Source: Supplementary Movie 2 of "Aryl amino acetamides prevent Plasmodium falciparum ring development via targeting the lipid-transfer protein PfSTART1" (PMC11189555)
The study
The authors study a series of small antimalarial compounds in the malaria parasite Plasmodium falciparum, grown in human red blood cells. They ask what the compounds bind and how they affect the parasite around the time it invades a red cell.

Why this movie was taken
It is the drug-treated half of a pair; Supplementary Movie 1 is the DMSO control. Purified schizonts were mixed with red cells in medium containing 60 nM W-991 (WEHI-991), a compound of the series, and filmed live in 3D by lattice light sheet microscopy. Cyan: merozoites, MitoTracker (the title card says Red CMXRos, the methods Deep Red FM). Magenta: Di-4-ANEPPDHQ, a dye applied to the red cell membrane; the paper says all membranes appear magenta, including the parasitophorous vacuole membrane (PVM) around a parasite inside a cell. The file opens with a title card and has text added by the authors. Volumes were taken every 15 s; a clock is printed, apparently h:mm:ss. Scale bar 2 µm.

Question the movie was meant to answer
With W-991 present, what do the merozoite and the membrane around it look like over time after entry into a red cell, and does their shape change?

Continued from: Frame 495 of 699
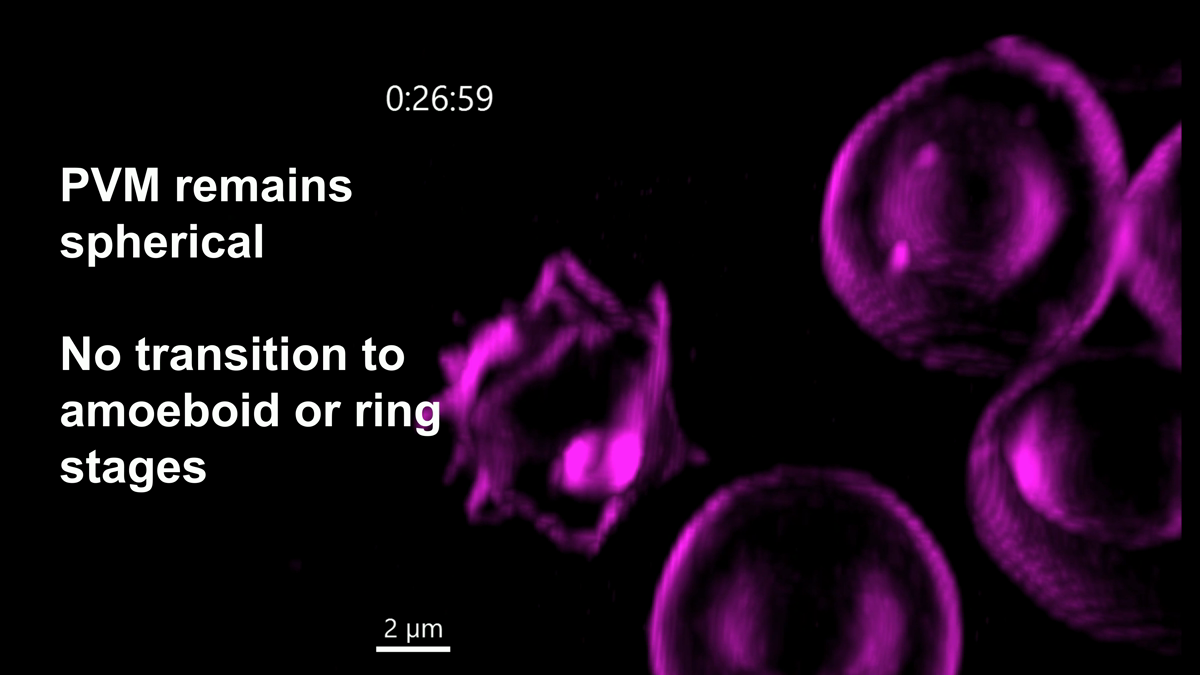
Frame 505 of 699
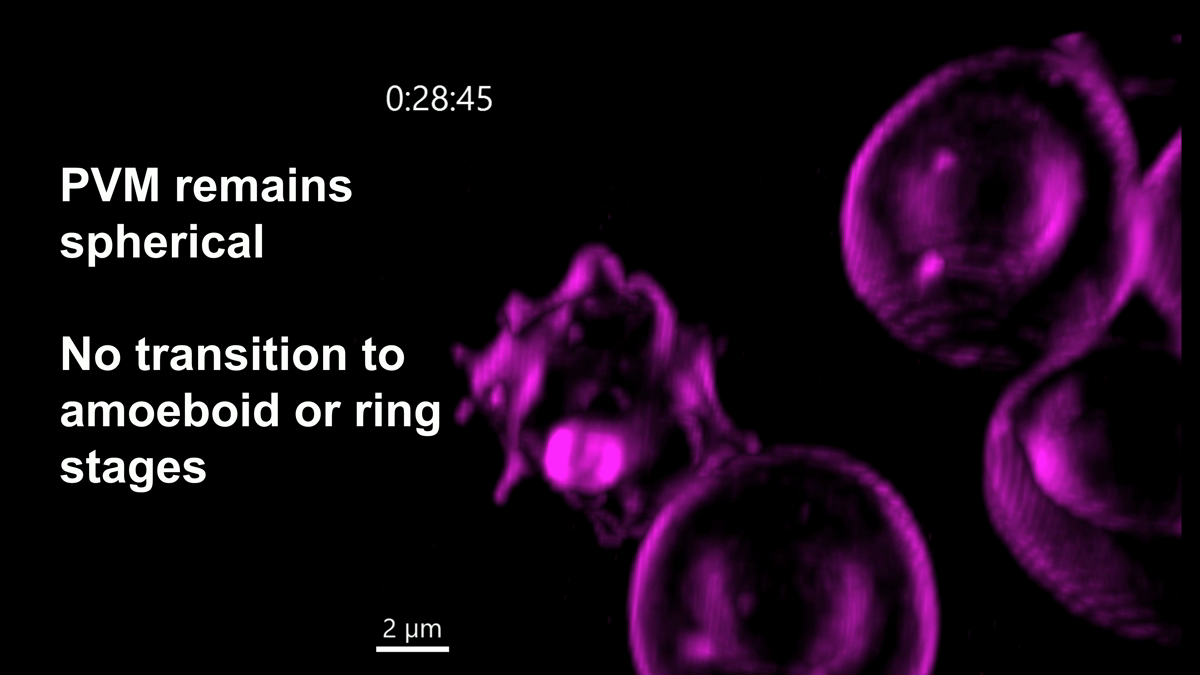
The host red cell remains a spiculated echinocyte, and the return of its narrow spikes by 0:27:20 confirms that the broader corners at 0:26:59 did not mean recovery. The spikes persist as the cell shifts, several ending in rounded knobs. The separate dots just outside the rim are probably spike tips whose stalks lie outside this view; shed vesicles are possible, but no release is visible. By 0:28:24 the cell again touches its lower neighbour, which stays smooth in the same drug, dye and light.

The vacuole comes clear of the strip of host membrane by 0:27:20, and its two Di-4-ANEPPDHQ-stained walls again enclose a narrow, dim centre. It measures about 2.2 by 1.9 µm, so its earlier elongation was probably partly the adjoining host membrane. The small spots nearby change without linking to it and are probably host folds or spikes seen end-on. The vacuole then holds its shape while its host moves, with no sign of amoeboid activity nearly 29 minutes after entry.

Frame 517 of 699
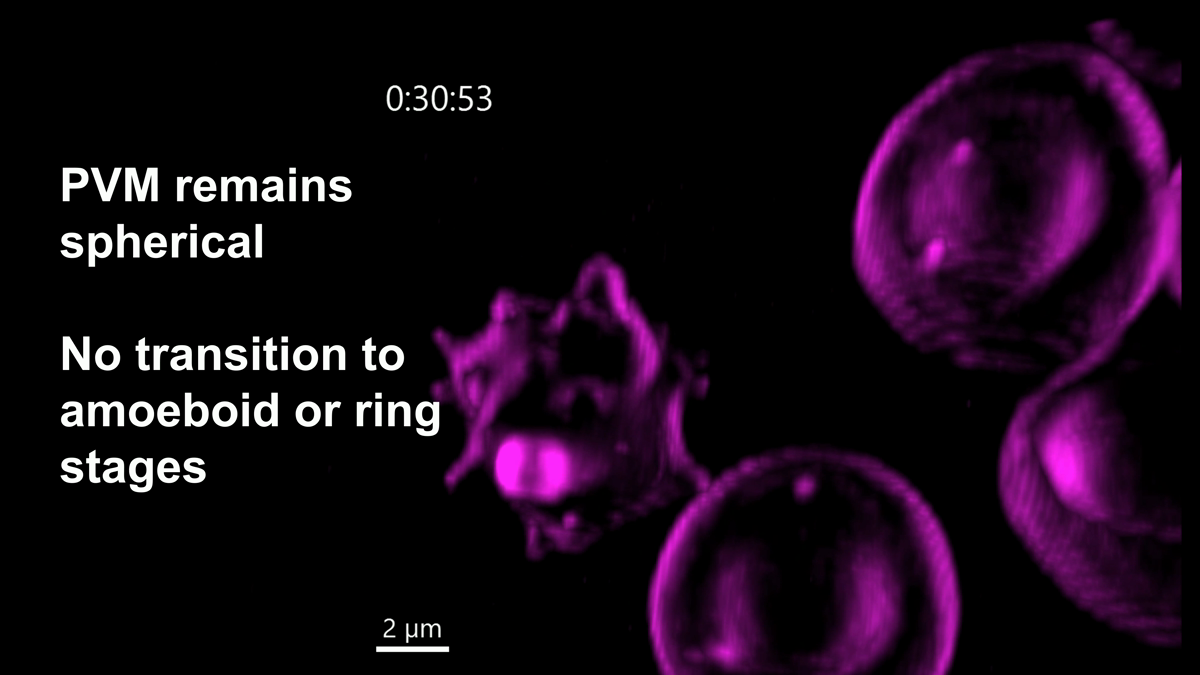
The crenated host red cell settles into a stable form. Its tall blunt peak and the long spike beside the vacuole stay recognisable for two minutes as the cell drifts, while smaller tips flicker in and out of view. Persistent individual spikes fit a membrane and skeleton held in an echinocyte shape rather than continuing collapse, with no recovery at nearly 31 minutes. The cell keeps touching its lower neighbour, which still grows no spikes.

The vacuole moves with its host, stays close to the same spike, and remains about 2 by 1.8 µm, its two Di-4-ANEPPDHQ-stained walls still enclosing a narrow dim centre. A faint haze beside it never sharpens into an arm and is probably host membrane above or below.

From 0:29:07, a dim arch about 1 µm wide persists inside the host, separated from the vacuole by a dark gap. It is probably a host fold or the base of a spike seen end-on, although detached vacuolar membrane cannot be excluded. Still no amoeboid reshaping is visible.

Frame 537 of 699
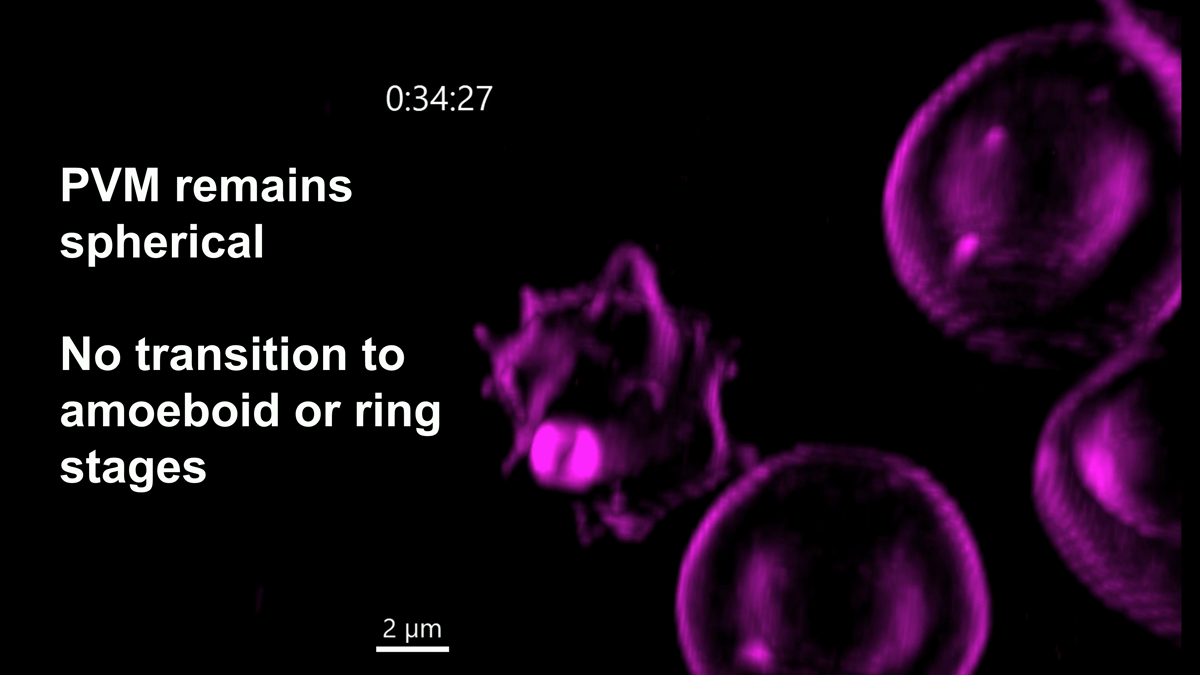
The vacuole stays rounded, and its host stays locked in the echinocyte form, 34 minutes after entry. The Di-4-ANEPPDHQ-stained compartment goes from about 2.1 by 1.8 µm to nearly 2 µm across in both directions, with no arm. From about 0:33:01 the dim centre tilts, and by 0:34:27 it is a slanting slit enclosed by bright membrane. This strengthens the reading of one closed compartment. The host's tall peak keeps its orientation, so the vacuole, or the parasite inside it, probably turns slightly within the host. A shift in the level viewed could look the same, and passive turning is not evidence of a motile parasite.

The host's main spikes persist, so its skeleton still holds the crenated shape without recovery. The dim arch fades but remains separate from the vacuole. All the cells shift together here, so this movement is drift of the field, not host motility.

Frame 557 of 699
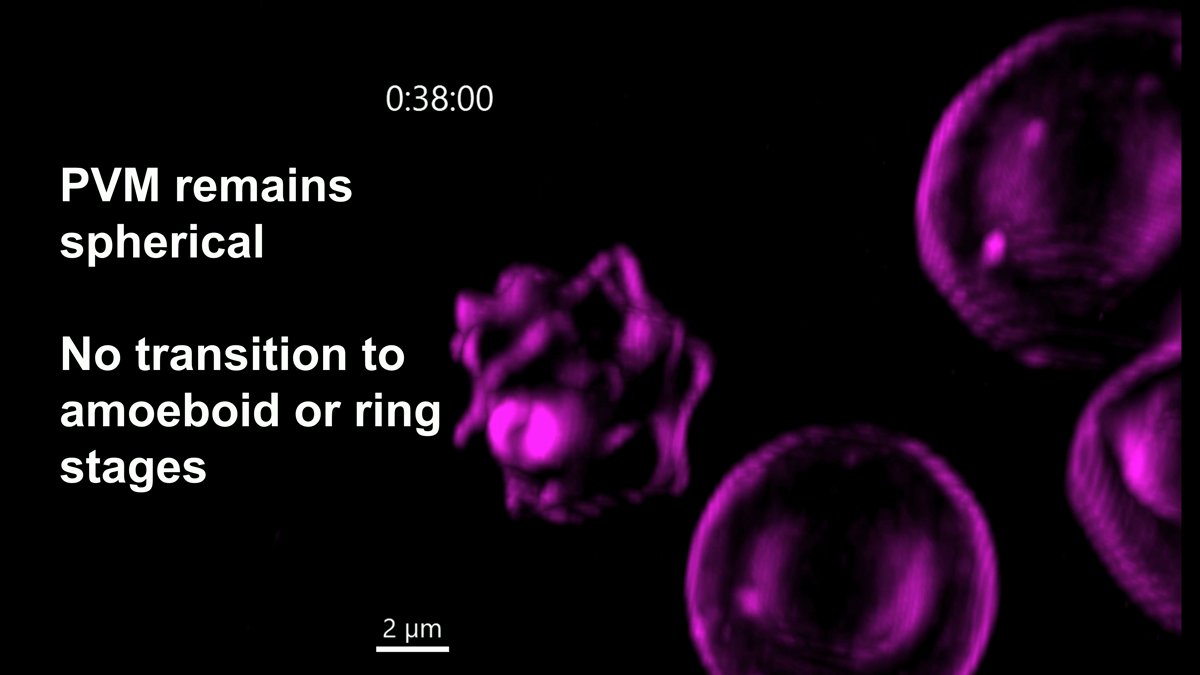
The vacuole keeps its rounded form at 38 minutes while its host crumples or turns around it, so there is still no amoeboid or ring transition. The Di-4-ANEPPDHQ-stained compartment stays about 2 µm across, with two bright walls around a slanting slit. A soft haze on its inner side broadens by 0:37:17 but gains no defined edge or tip, so it is more likely host membrane above or below than a parasite arm.

The host red cell holds its spikes until 0:36:35, then by 0:37:17 parts from the lower neighbour and shows blunter, thicker projections, with membrane folds crossing its interior. This may be the spikes shortening on a more compact body, as in advanced echinocytosis, but the abrupt change coinciding with separation fits a turn or a new level through the cell at least as well. The dim arch is lost among these folds, which favours it having been host membrane. The lower neighbour stays smooth.

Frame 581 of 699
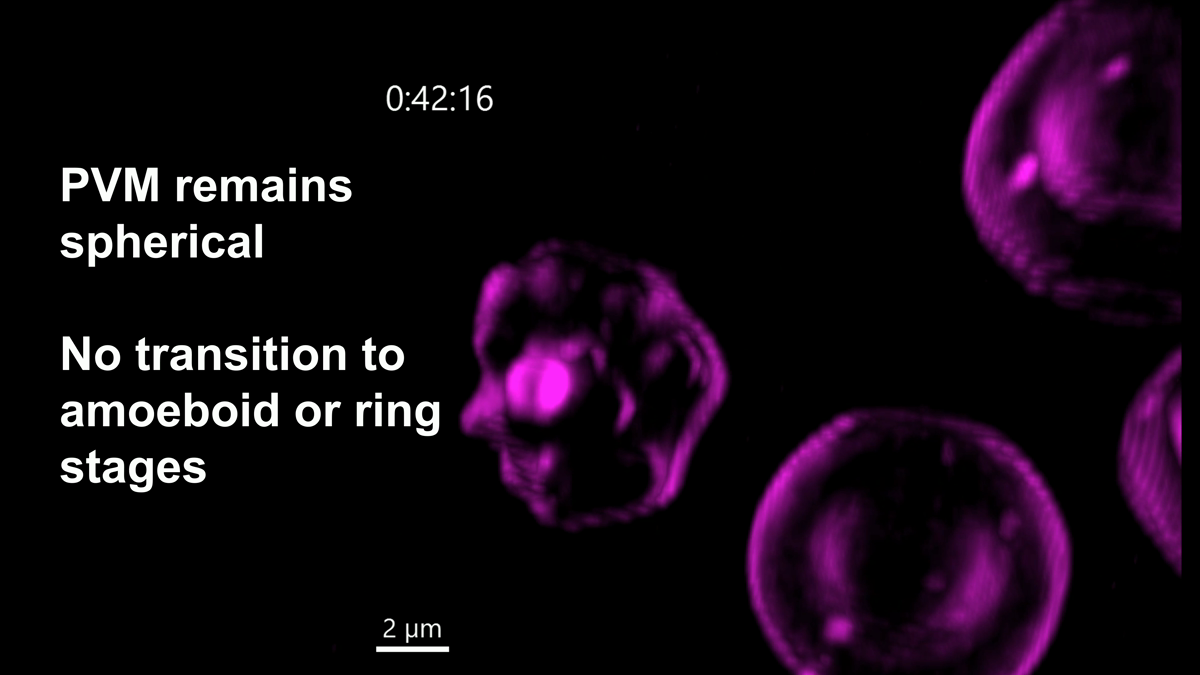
The host red cell begins to lose its crenated outline. The tall peak shortens and the spikes on the side facing the neighbours flatten gradually, mostly after 0:40:08, leaving a polygonal rim with one blunt point near the vacuole by 0:42:16. The gradual change, with no shrinkage of the cell's profile, fits early recovery from echinocytosis better than collapse, perhaps as ion balance or leaflet area is restored. A turn or new viewing level could also hide spikes, and internal folds remain, so recovery is not established.

The vacuole does not relax along with its host: its Di-4-ANEPPDHQ-stained body stays about 1.8–2 µm across. Its walls blur together around 0:40:08, then reappear with a more upright slit, probably from turning. The haze beside it recedes, supporting host membrane rather than a parasite arm. A curved strand touches its edge and a separate crescent lies deeper; both are probably host folds. After 42 minutes, no amoeboid or ring form is visible.

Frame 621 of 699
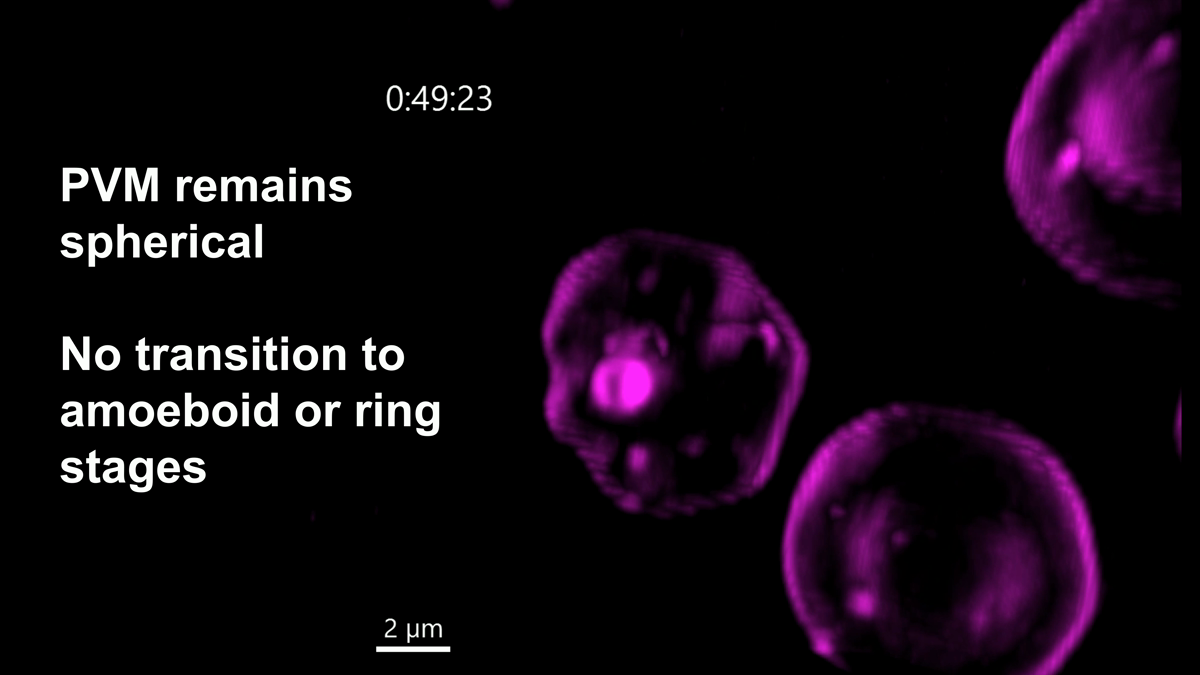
The host red cell is probably recovering from echinocytosis, a reading strengthened by seven minutes without spikes returning as the cell drifts. The blunt point beside the vacuole shrinks slowly: it is still clear at 0:45:28, is a low corner at 0:46:53, and is gone by 0:47:36, leaving a smoother, still angular rim with a shallow dent. The cell's profile barely changes in size, so its membrane and skeleton seem to be relaxing without obvious swelling. Internal folds remain, including a flap at the far corner, so recovery is incomplete.

The vacuole does not follow. Its Di-4-ANEPPDHQ-stained body stays rounded at about 1.7–1.9 µm, and its slit tilts, blurs and returns upright, as expected from turning. Because the host relaxes while the vacuole stays compact, crenation alone is unlikely to be holding it round.

A dim membrane patch persists against one side, ending from about 0:43:41 with a tiny loop. It could be a host fold or a small PVM extension, but it does not lengthen into an arm. No amoeboid or ring form is visible at 49 minutes.

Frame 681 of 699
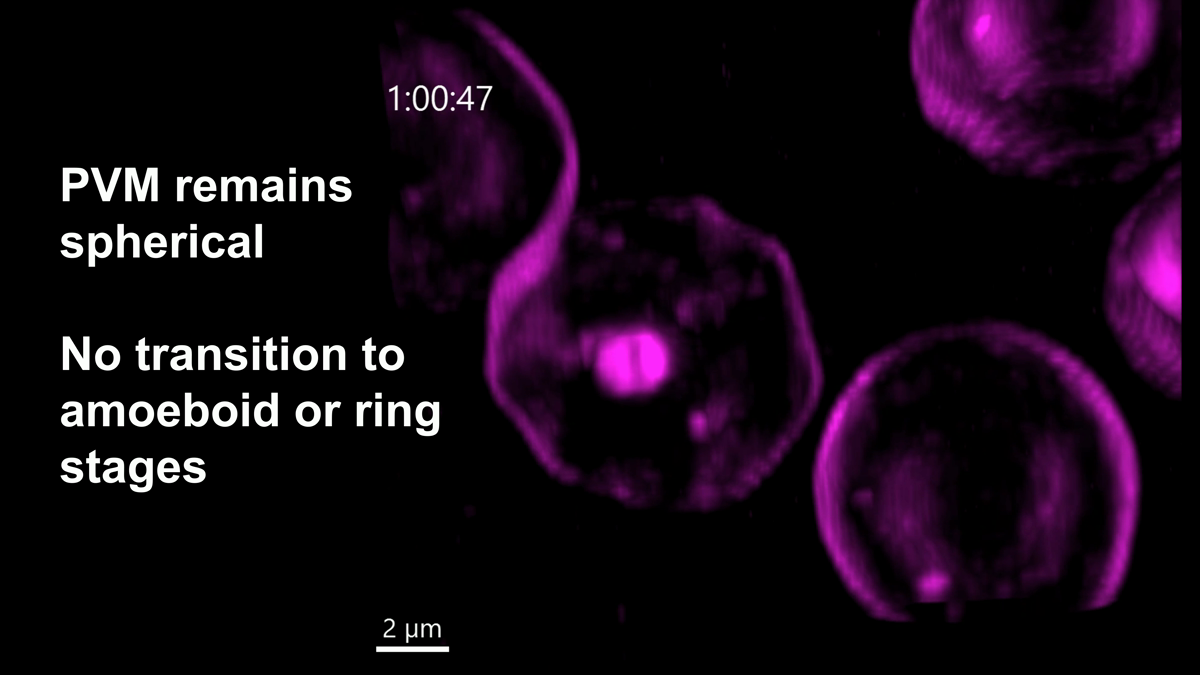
The host red cell opens out into a broad, smoother polygon, while the vacuole inside it remains compact. Another red cell presses against the host from about 0:55:24, while it still has a scalloped rim and internal folds. The host begins to widen by 0:57:19, and by 1:00:47 it spans about 9 µm instead of 7 µm, close to its lower neighbour's width, with most folds gone. This fits recovery from echinocytosis toward a disc. The speed and the contact suggest that it also tipped to a flatter view, so swelling cannot be inferred.

The vacuole shows a small round dark centre at 0:56:10, which fills in by 0:57:19. It looks elongated at 0:58:52, then returns to about 2 by 1.8 µm, its two Di-4-ANEPPDHQ-stained walls flanking a thin slit. These quick changes of look fit turning better than a stage change. The dim patch and tiny loop appear to shift to another side yet stay beside it as other folds vanish. That favours membrane joined to the vacuole, but no arm grows.

In other work most parasites become amoeboid within about 20 minutes (PMC12116788), and the vacuole in the DMSO movie is broad and irregular by about 12 minutes, so at one hour delay or arrest is convincing for this parasite. Its viability remains unknown, and one cell on each side cannot prove the drug's part.

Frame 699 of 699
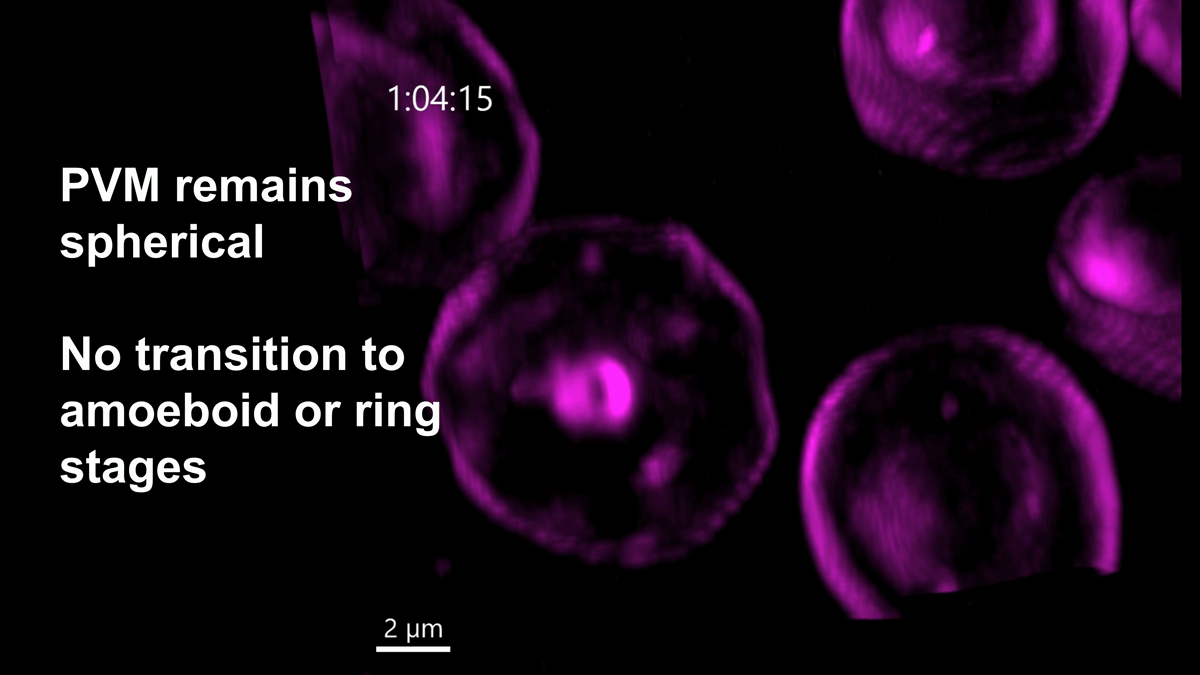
The host red cell completes most of its recovery from echinocytosis, while the parasite's vacuole inside it stays compact. The host's rim becomes rounder and spans about 9.5 µm in both directions. It keeps this outline as it parts from the lower neighbour by 1:04:15, so its relaxed shape does not depend on that contact. A few corners and internal membrane patches remain.

The vacuole's main body is about 2.3 by 2 µm, and its slit widens into a small dark gap between the two Di-4-ANEPPDHQ-stained walls. Turning could explain this. The gap alone cannot decide between a round parasite and a young ring, because in the DMSO movie the vacuole labelled as a ring is also compact and slit after about 80 minutes. What sets this parasite apart is that no amoeboid stage came first. The dim patch on one side persists and ends as a tapered nub about 1 µm long. It is probably membrane joined to the vacuole, perhaps a PVM extension, so "spherical" is approximate, but it varies without growing into an arm.

In this one cell, W-991 permitted entry, and no amoeboid transition followed in 64 minutes. Whether the parasite died, stalled or was confined by a stiff vacuole remains open. The contrast with the control cell supports an effect of the drug, but more cells are needed.

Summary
A *P. falciparum* merozoite enters a red cell by driving itself into an infolding of host membrane, which becomes the PVM. From other work, parasites then usually become amoeboid within about 20 minutes (PMC12116788). Here, in 60 nM W-991, a MitoTracker-labelled merozoite lay at its host at 0:00:00, membrane cupped it at 0:00:19, and by 0:00:50 a Di-4-ANEPPDHQ-stained compartment surrounded much of it, as expected after entry. MitoTracker signal was last clear near 0:08:44, but the compartment persisted, about 2 µm across and mostly rounded, until 1:04:15.

The host responded strongly. It buckled from 0:01:03, stayed angular, and became a spiculated echinocyte from about 0:23:36. Its spikes flattened mainly after 0:40:08, and by 1:00:47 it was a broad, smoother polygon, although a change in viewing angle may contribute. The vacuole turned and was carried with its host but did not relax or spread with it. The lower neighbour, in the same drug, dye and light, never grew spikes.

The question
The movie largely answers it for one cell. The merozoite appears compact at invasion (frame 101), then lies within a bright membrane compartment (frame 189). That membrane stays compact from frame 277 to frame 699, with a side lobe or nub at times and brief changes in outline, but no sustained arm; frames 345, 557 and 699 show this well. "Remains spherical" is therefore approximately right. In the DMSO movie, the vacuole is broad and irregular by about 12 minutes, some 3 by 2 µm with a thin extension at times, and stays so for most of an hour. It then becomes compact and slit again at the stage labelled ring. So the clear difference is the missing amoeboid stage; compactness or a slit at the end does not by itself exclude a ring. The merozoite's own later shape is not shown, because MitoTracker is lost and the membrane dye cannot separate parasite membrane from PVM. The pair supports an effect of W-991, but one cell on each side cannot prove it, or tell death from arrest.

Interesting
The host's crenation peaks more than 20 minutes after entry and then eases. Other work describes 5–10 minutes, and the control host crenates from about 1.5 minutes and is smooth by 10. With peptides that block AMA1–RON2, echinocytes often failed to recover within 30 minutes, and the few parasites that penetrated did not become rings; those authors suspected poor resealing at the entry site (PMC4344246). A similar defect here is a guess. I am confident of the long crenation, less so of its recovery, and unsure of the cause. Scoring many invaded cells with and without drug, with calcium and 3D volume measurements, would test this.

Entry followed by a parasite that stays round resembles parasites lacking the phospholipid transfer protein PV6, which cannot expand their surface and become spherical (PMC12116788). Blocked membrane supply could explain this vacuole, but nothing here reports it. Measuring vacuole surface area in 3D and comparing PV6-deficient parasites would test the idea.

A membrane patch stays beside the vacuole late on, ending as a nub about 1 µm long. It could be a PVM extension or unresolved entry membrane. Attachment is probable, its identity a guess. A tagged PVM protein with a separate parasite membrane marker, or correlative electron tomography, could identify it.

MitoTracker disappears within ten minutes while the vacuole persists. In the control parasite it also fades, but is still visible at about 30 minutes. Faster depolarisation is possible, but dye load, light and display may differ between the movies, so bleaching and dye loss remain open. Matched light doses, and a cytosolic fluorescent protein with later washout and growth, would separate them.

